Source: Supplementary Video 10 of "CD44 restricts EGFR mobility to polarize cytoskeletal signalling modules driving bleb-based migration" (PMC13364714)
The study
The authors squeeze human metastatic melanoma cells (A375M2) to a height of 3 µm between surfaces coated with PLL-g-PEG, so that they can barely adhere. Confined cells can push out blebs, which are pressure-driven protrusions of the cell surface; some become long and last many minutes. Using live imaging, drugs, gene knockdown and modelling, the study asks how growth factor receptor signalling and the cytoskeleton are organised in such cells.

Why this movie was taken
To follow the EGF receptor while a bleb initiates and elongates. Live confocal time-lapse of cells expressing EGFR-GFP (EGF receptor fused to GFP); no drug or knockdown is mentioned. Single panel, one channel, shown in false colour: dark blue is low and yellow is high GFP intensity (colour bar 87 to 241). The printed clock runs from 0 to 30 min; the frame interval is not stated, but appears to be about 1 min. Scale bar 10 µm.

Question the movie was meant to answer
Where is EGFR-GFP in the cell as a bleb forms and grows, and does its distribution change over time?

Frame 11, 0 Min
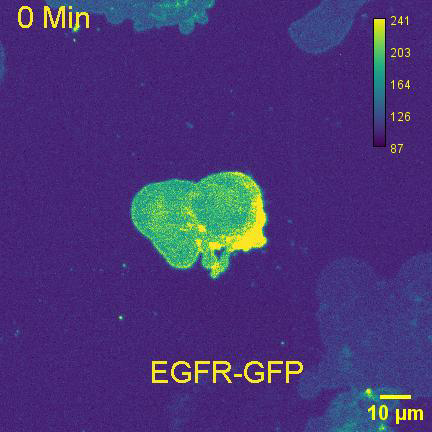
This A375M2 melanoma cell is squeezed to 3 µm and can barely adhere, so it changes shape mainly through internal pressure. Beneath its membrane lies a contractile actomyosin cortex. In other blebbing cells, a bleb starts where the membrane detaches from the cortex or the cortex breaks. Cytoplasm then pushes the membrane out, and a new cortex later assembles under it. EGFR is a transmembrane receptor that diffuses in the plasma membrane and cycles through endosomes, so EGFR-GFP reports both surface and internal pools. The movie asks whether a growing bleb receives receptor evenly or whether one end keeps more of it.

The cell is already blebbing and already asymmetric. Smooth, rounded lobes bulge from one side with moderate, fairly even EGFR-GFP and only a thin edge, as expected for pressure-inflated membrane. The opposite margin is crenulated and holds the strongest signal, which curves around a large round, dimmer region that is probably the nucleus. This pool could be folded, crowded membrane, packed perinuclear vesicles or truly concentrated receptor; the display saturates there, so gradients within it are hidden. Small knobbly protrusions beside it may be small blebs or retracting membrane. Which lobe will elongate cannot yet be told. Neighbouring cells express far less EGFR-GFP.

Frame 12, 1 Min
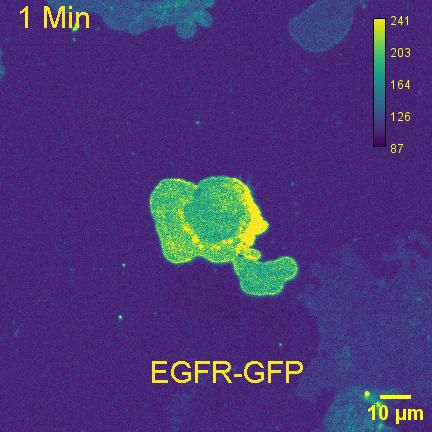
The cell has pushed out a new bleb, roughly 20 µm across, within about a minute, while its older lobes on the far side have drawn in. That speed fits pressure-driven flow. Probably the cortex gave way near the small knobbly protrusions, and contraction elsewhere drove cytoplasm through the narrow neck. The shrinking lobes may have supplied some of the volume. A rounded secondary bulge on the new bleb suggests its surface is yielding unevenly.

EGFR-GFP is present across the new bleb at a moderate, fairly even level with a thin edge, so receptor-bearing membrane arrived with the expansion, by flow or unfolding. The strongest pool stays on the crenulated cell-body margin beside the neck rather than filling the bleb. EGFR-GFP looks somewhat stronger in the shrinking lobes, perhaps because their membrane is crowding. Bright spots now ring the dim nucleus more clearly, which supports a vesicular contribution there.

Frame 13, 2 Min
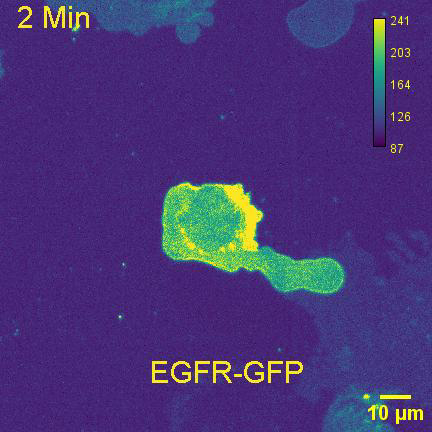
The bleb is elongating from one end instead of inflating all round. The secondary bulge seen at 1 min has become its leading tip and has advanced about 15 µm in a minute. The older part of the bleb has stayed in place and has not widened, so the tip is the weakest site; a reassembling cortex may be starting to restrain the sides, although one minute is too short to show that. The shallow waist between the two parts may mark where expansion restarted. Meanwhile the cell body has drawn in its far lobes and tapers into a broader neck, consistent with contraction pushing cytoplasm into the bleb; the nucleus stays behind.

EGFR-GFP remains moderate along the bleb, with no enrichment at the tip. The body beside the neck is brighter, and the strongest pool still lines the crenulated margin, now extending farther along it. The former cleft between lobes has also become a bright, crumpled edge, which favours membrane folding as part of that signal, though receptor concentration or vesicles could contribute.

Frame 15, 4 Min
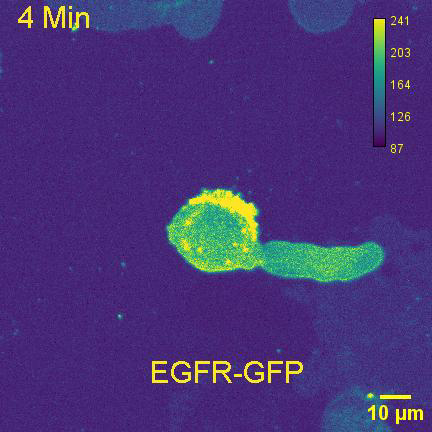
The cell is transferring its contents from body to bleb, and the bleb is still lengthening, but more slowly. Its tip advanced about 7 µm in the first minute and 6 µm in the next, against 15 µm before. The slowing could reflect falling pressure, a strengthening tip cortex or greater flow resistance through the neck, which has narrowed. The earlier waist filled out, leaving a nearly uniform tube about 40 µm long, so that stretch of wall was still yielding. The body has lost its last smooth lobe and tightened around the nucleus, consistent with contraction driving cytoplasm forward.

EGFR-GFP remains highest on the crenulated body margin. This pool has shifted away from the neck, perhaps by cortical flow or rotation of the body. Within the bleb, EGFR-GFP is slightly higher along the middle-to-distal shaft than at the base or extreme tip, but shows no tip accumulation. Perinuclear spots stay in the body, probably endosomes held behind with the nucleus.

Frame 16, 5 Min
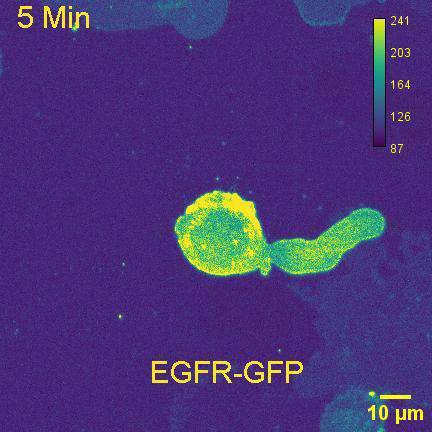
The bleb has reached a steady length and is changing direction instead. Its path length stays near 40 µm, while its tip now lies 12–15 µm to one side of where it was and the distal half has narrowed from roughly 11 to 9 µm. The distal half could have swung, through uneven cortical contraction on its two sides. Alternatively, the tip could have kept growing sideways while the older wall was drawn back; one minute does not separate these. A very dim neighbouring cell lies close to the outside of the bend, so contact may also contribute. The narrower distal shaft suggests that a contractile cortex has begun to reassemble there.

The body has rounded further and moved 2–3 µm toward the bleb, with the neck still tightly pinched. Small bulges at its rear and beside the neck suggest that it remains pressurised.

Strong EGFR-GFP now extends around more of the body margin and is no longer confined mainly to the crenulated arc, so lateral spreading or membrane crowding is plausible. The bleb shaft is also brighter, and its weak peak has shifted from about 20 to about 11 µm from the neck. The leading end still does not concentrate receptor. Part of the brightening is cell-wide and may be focus.

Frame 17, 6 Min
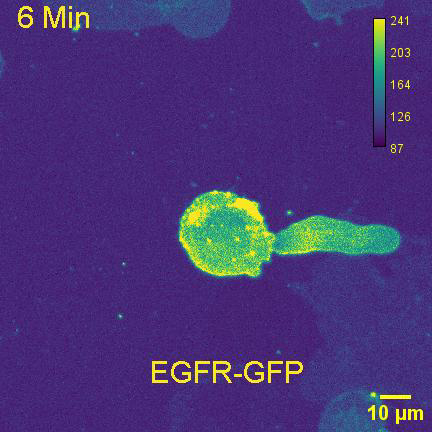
The bleb has straightened without lengthening. Its path length is still about 40 µm, but its tip lies roughly 8 µm back from its last position, so last minute's bend was transient. It moved toward the dim neighbour, which weakens contact as the cause of the bend and favours shifting cortical tension or renewed tip growth in another direction. The proximal shaft is slightly wider than the distal part, perhaps because cytoplasm is redistributing inside the bleb.

EGFR-GFP now peaks in the proximal-to-middle shaft and along one proximal edge, while the distal third is dimmer. This is the first clear tip-to-base bias within the bleb. A reassembled cortex flowing rearward could carry receptor-bearing membrane this way: in other A375 leader blebs, actin and the actin-bundling protein Eps8 move from tip to neck (PMC4522647). Selective retention of receptor near the base would look the same, and wrinkling or greater thickness could exaggerate it.

The body's bright arc has broken into a compact patch on the neck-side shoulder and a weaker one opposite, so the spread around the margin did not last. The body's rear bulge has drawn in, and its surface beside the neck is now jagged, consistent with local contraction.

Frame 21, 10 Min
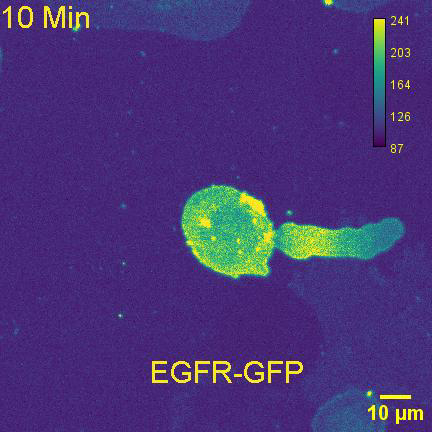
The bleb has settled into a stable, polarised state: it keeps its length, but its EGFR-GFP gradient has sharpened. Its path length is still about 40 µm, while its distal part points first to one side and then to the other. A narrower, dimmer knob formed at the tip by 8 min, suggesting that the leading surface still yields locally.

EGFR-GFP now peaks in a broad band roughly 5–20 µm from the neck and falls to its lowest level at the tip, less than half the peak. This bias has lasted through the changes in bending. At 10 min the middle shaft is nearly as wide as the bright band yet dimmer, which argues against width alone. In another leader bleb of this study, a lipid-anchored membrane marker (CAAX-eGFP) is even from neck to tip, so extra membrane is an unlikely cause there. Rearward actin flow is not required either: the study concludes that it is dispensable, and an EGFR-GFP slope remains, though more gradual, in a cell whose actin flow was nearly stopped by jasplakinolide. Retention of receptor near the base is therefore the better explanation here, although this movie does not test it.

The body's neck-side shoulder patch persists, while the opposite patch has compacted into a spot beside the nucleus, probably endosomes.

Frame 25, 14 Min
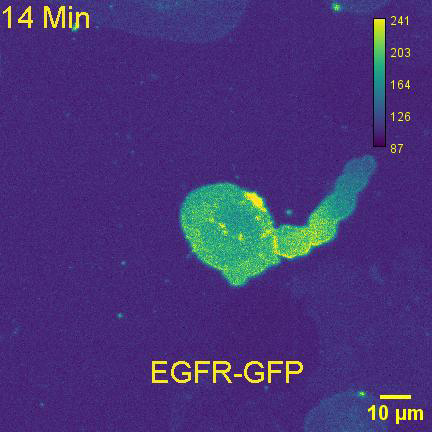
The bleb holds its length by renewing itself rather than by standing still. Its path is still 40–44 µm, but its wall is travelling toward the body: one outward curve moved from about 25 to 15 to 5 µm from the neck between 11 and 13 min, and an opposite curve followed a minute later. At about 10 µm/min, this suggests rearward cortical flow balanced by fresh extension at the narrow tip, although frames a minute apart make the tracking provisional. Actin in other leader blebs of this study moves toward the neck at a similar rate, about 5–9 µm/min.

EGFR-GFP keeps its gradient, lowest at the tip and high over the proximal half. The half-maximum stays 22–24 µm from the neck while the curves pass through it, so receptor is not simply riding on the moving wall. By 14 min the dim gap at the neck has filled, and a bright line marks where the bleb base meets the body, perhaps folded or apposed membranes.

The body's margin has smoothed and dimmed, apart from the shoulder patch and one small new protrusion. The large spot beside the nucleus has broken into smaller puncta, as endosomes might.

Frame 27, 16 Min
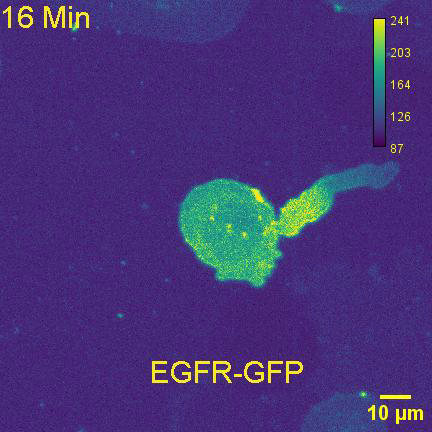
The bleb keeps renewing itself, and its receptor gradient has steepened almost to a step. Between 14 and 15 min its tip turned and extended a thin segment sideways. By 16 min the bend behind that segment lay about 10 µm closer to the body, while total length stayed near 45 µm. This supports the earlier estimate of rearward transport, although a sideways swing could contribute.

The older wall has packed into a jagged proximal stretch about 12 µm wide, where EGFR-GFP is highest; the newer distal tube is about 7 µm wide and the dimmest yet. New tip membrane therefore seems to arrive poor in receptor, while receptor stays behind near the base. Crumpling of the compacted wall could add signal, but it would not by itself empty the tip. Photobleaching in another leader bleb of this study shows the directions can oppose: a lipid-anchored marker bleached near the neck moved toward the tip, against the direction of actin flow. Membrane may thus reach the tip by forward flow while most EGFR is held back.

The base has narrowed sharply, consistent with local cortical contraction, and the bright line there is gone, suggesting it marked temporarily apposed or folded membrane. The body's margin below the neck bulged and became irregular, so pressure may be finding another weak site there. The shoulder patch and puncta persist.

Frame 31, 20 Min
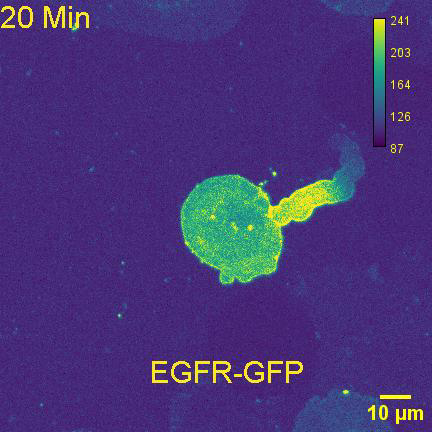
The bleb now holds a steady state: its wall keeps moving while its EGFR-GFP pattern stays put. The distal tube turned sharply sideways by 20 min, and bulges on the proximal shaft appear to have shifted toward the body by roughly 7 µm between 18 and 19 min, yet length remains 40–45 µm. The boundary between receptor-rich base and receptor-poor tip stays about 20 µm from the neck. Receptor is therefore probably not fixed to the moving wall, but held in a zone where it moves less freely. Photobleaching in another cell of this study fits that: EGFR-GFP recovered more slowly at the bleb base than at the tip, and the study attributes the restriction to the adhesion protein CD44, whose own signal also ends in a step partway along a bleb. CD44 was not imaged here.

The contrast has increased, with the tip fading toward background. The basal brightening at 20 min is probably sharper focus, since the body brightened by a similar fraction. Signal now reaches the neck and abruptly drops in the body, suggesting that the constriction slows receptor transfer.

The shoulder patch dispersed, and bright specks lie just outside it, perhaps shed membrane. The body's irregular margin smoothed by 18 min, then formed small new blebs, showing that it remains pressurised.

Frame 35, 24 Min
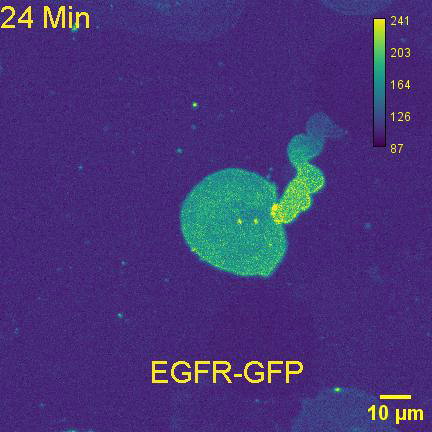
The bleb's wall is still being carried toward the body, but its remodelling is slowing. A bend about 28 µm from the neck at 20 min lies roughly 19 µm away by 24 min, and the bend beyond it also crept inward. Path length is still about 40 µm, but between 23 and 24 min the shape barely changed, and the tip has tapered to a thin point. Tip extension and rearward cortical flow have probably weakened together. The body's small blebs have smoothed away, consistent with lower pressure or a firmer cortex.

EGFR-GFP remains highest at the base, with a bright spot at the neck, but the step has softened: an intermediate lobe now separates the receptor-rich shaft from the dim tip. Receptor may be leaking forward as the base holds it less tightly, or the wall may be shortening around the boundary. The half-maximum itself still lies about 23 µm from the neck. The overall dimming and softer edges probably include focus drift or bleaching, so they do not establish receptor loss.

Two puncta persist near the nucleus. Specks outside the shoulder appear to have drifted away, supporting detached membrane.

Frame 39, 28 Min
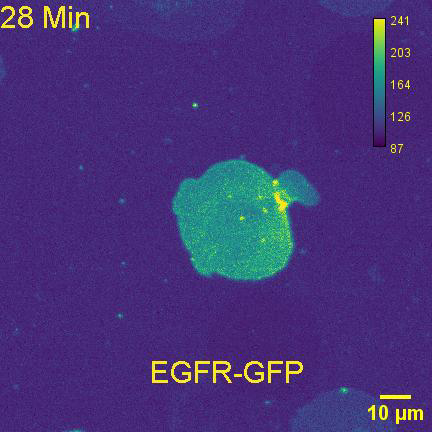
The cell is now taking its bleb back, and it absorbs the base first. The bleb stayed about 40 µm long until 25 min, then shortened to about 25 µm by 27 min and 15 µm by 28 min. Its neck broadened and its proximal shaft merged into the body's flank, so the pinch has probably opened and cortical contraction is drawing the wall in faster than the tip extends.

The receptor-rich shaft collapsed into a compact, saturated EGFR-GFP patch at the junction, where crumpled membrane, accumulated receptor or both could contribute. Signal also rose along the adjacent flank, suggesting that receptor-bearing membrane is returning to the body as the barrier weakens. The distal lobe arrived still dim and rounded, so retraction has not erased the polarity.

The body widened and pushed out bulges, first at the rear by 27 min and then opposite the bleb, probably as cytoplasm returned. The body therefore remains pressurised, despite the quiet surface at 24 min. More puncta are visible around the nucleus, possibly endosomes, though focus may contribute.

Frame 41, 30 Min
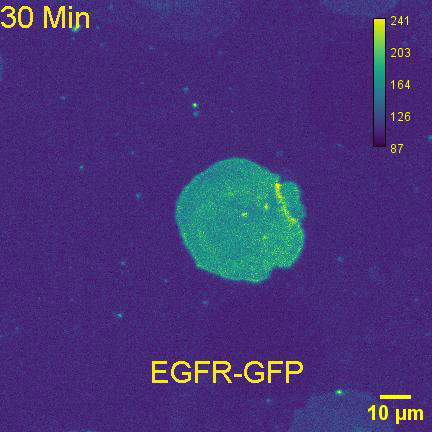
The cell has almost completely reabsorbed the bleb, and the receptor difference that marked it is now fading. By 29 min the distal lobe, still dimmer than the body but brighter than a minute before, had folded down along the body's flank; by 30 min it is a broad, ragged cap reaching only about 7 µm beyond it, with EGFR-GFP at the body's level. Crowding of the shrinking membrane, receptor entering from the body or the former base, or both could explain that stepwise rise.

The compact receptor-rich patch has become a thin line, about 14 µm long, between cap and body. Folded or apposed membranes probably contribute, as suspected for the line at 14 min, though concentrated receptor may remain there.

The body remains pressurised: its rear bulge vanished by 29 min as a wide bulge opened elsewhere, then that partly withdrew while the flank beside the cap swelled. None elongated. Perinuclear puncta persist. Receptor polarity thus developed after the bleb elongated, lasted while it was maintained, and is weakening with its collapse.

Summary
This confined melanoma cell makes and maintains a bleb, probably through contraction-driven pressure, local yielding of its surface and a reassembling cortex. Pressure, actin and myosin were not imaged. At 0 min the cell already had lobes and a crenulated margin rich in EGFR-GFP. By 1 min it had pushed out a new bleb, and by 4 min this reached about 40 µm as the body contracted around its nucleus. EGFR-GFP was moderate and fairly even in the young bleb. A bias toward the base appeared at about 6 min, was clear by 10 min and was almost a step by 16–20 min. Meanwhile length stayed near 40–45 µm while bends moved toward the body at about 10 µm/min, which suggests rearward cortical flow balanced by tip extension. The receptor boundary stayed 20–24 µm from the neck, so it did not move with those bends. The step softened by 24 min as remodelling slowed. After 25 min the cell drew the bleb in, base first. By 30 min only a cap remained, bordered by a bright line, with receptor signal near the body's level.

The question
The movie answers when and where clearly, but not why. EGFR-GFP enters the bleb as it forms and is nearly even at 1–4 min, while the strongest pool stays on the body margin. It then redistributes: signal favours the proximal half from 6 min, peaks near the base at 10 min, and at 20 min fills the basal 20 µm while the tip approaches background. The leading tip never becomes enriched. Bleaching alone cannot explain this, because the base brightened while the tip faded, even before the sharper focus at 20 min. Other movies of the study narrow the cause. A lipid-anchored marker is even along a bleb, which argues against folding or thickness. It also drifts toward the tip after bleaching, opposite to actin. An EGFR slope survives when actin flow is nearly stopped, and EGFR recovers more slowly at the base than at the tip. Retention at the base, which the study attributes to CD44, therefore fits better than rearward sweeping. Those are other cells, receptor activity is not reported, and this is one cell.

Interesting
The body expanded before the bleb shortened. Between 10 and 20 min its outline grew by about a quarter while the bleb lost a similar fraction of its area at similar length, so cytoplasm may already have been returning. Confidence is moderate, because height and focus could vary; a volume dye with 3D imaging would test it.

The crenulated, receptor-rich body margin disappeared as the body spread, leaving a mostly smooth edge by 30 min. Its folds may be a membrane reservoir that unfolds to supply area. The loss is clear, but the cause is uncertain, since endocytosis and bleaching also reduce signal. A membrane dye, tension probe and endocytosis block could separate these.

The receptor boundary formed late. In the study's CD44 movie, CD44-GFP already ends in a step while the bleb is young, whereas EGFR-GFP here was even at 4 min and needed about 10 more minutes to sharpen. EGFR may therefore enter with the first surge of membrane and be caught only later, once a restricting zone builds up at the base. Confidence is low, because the two proteins were filmed in different cells. Imaging EGFR and CD44 together from initiation, with and without CD44 knockdown, would test this.

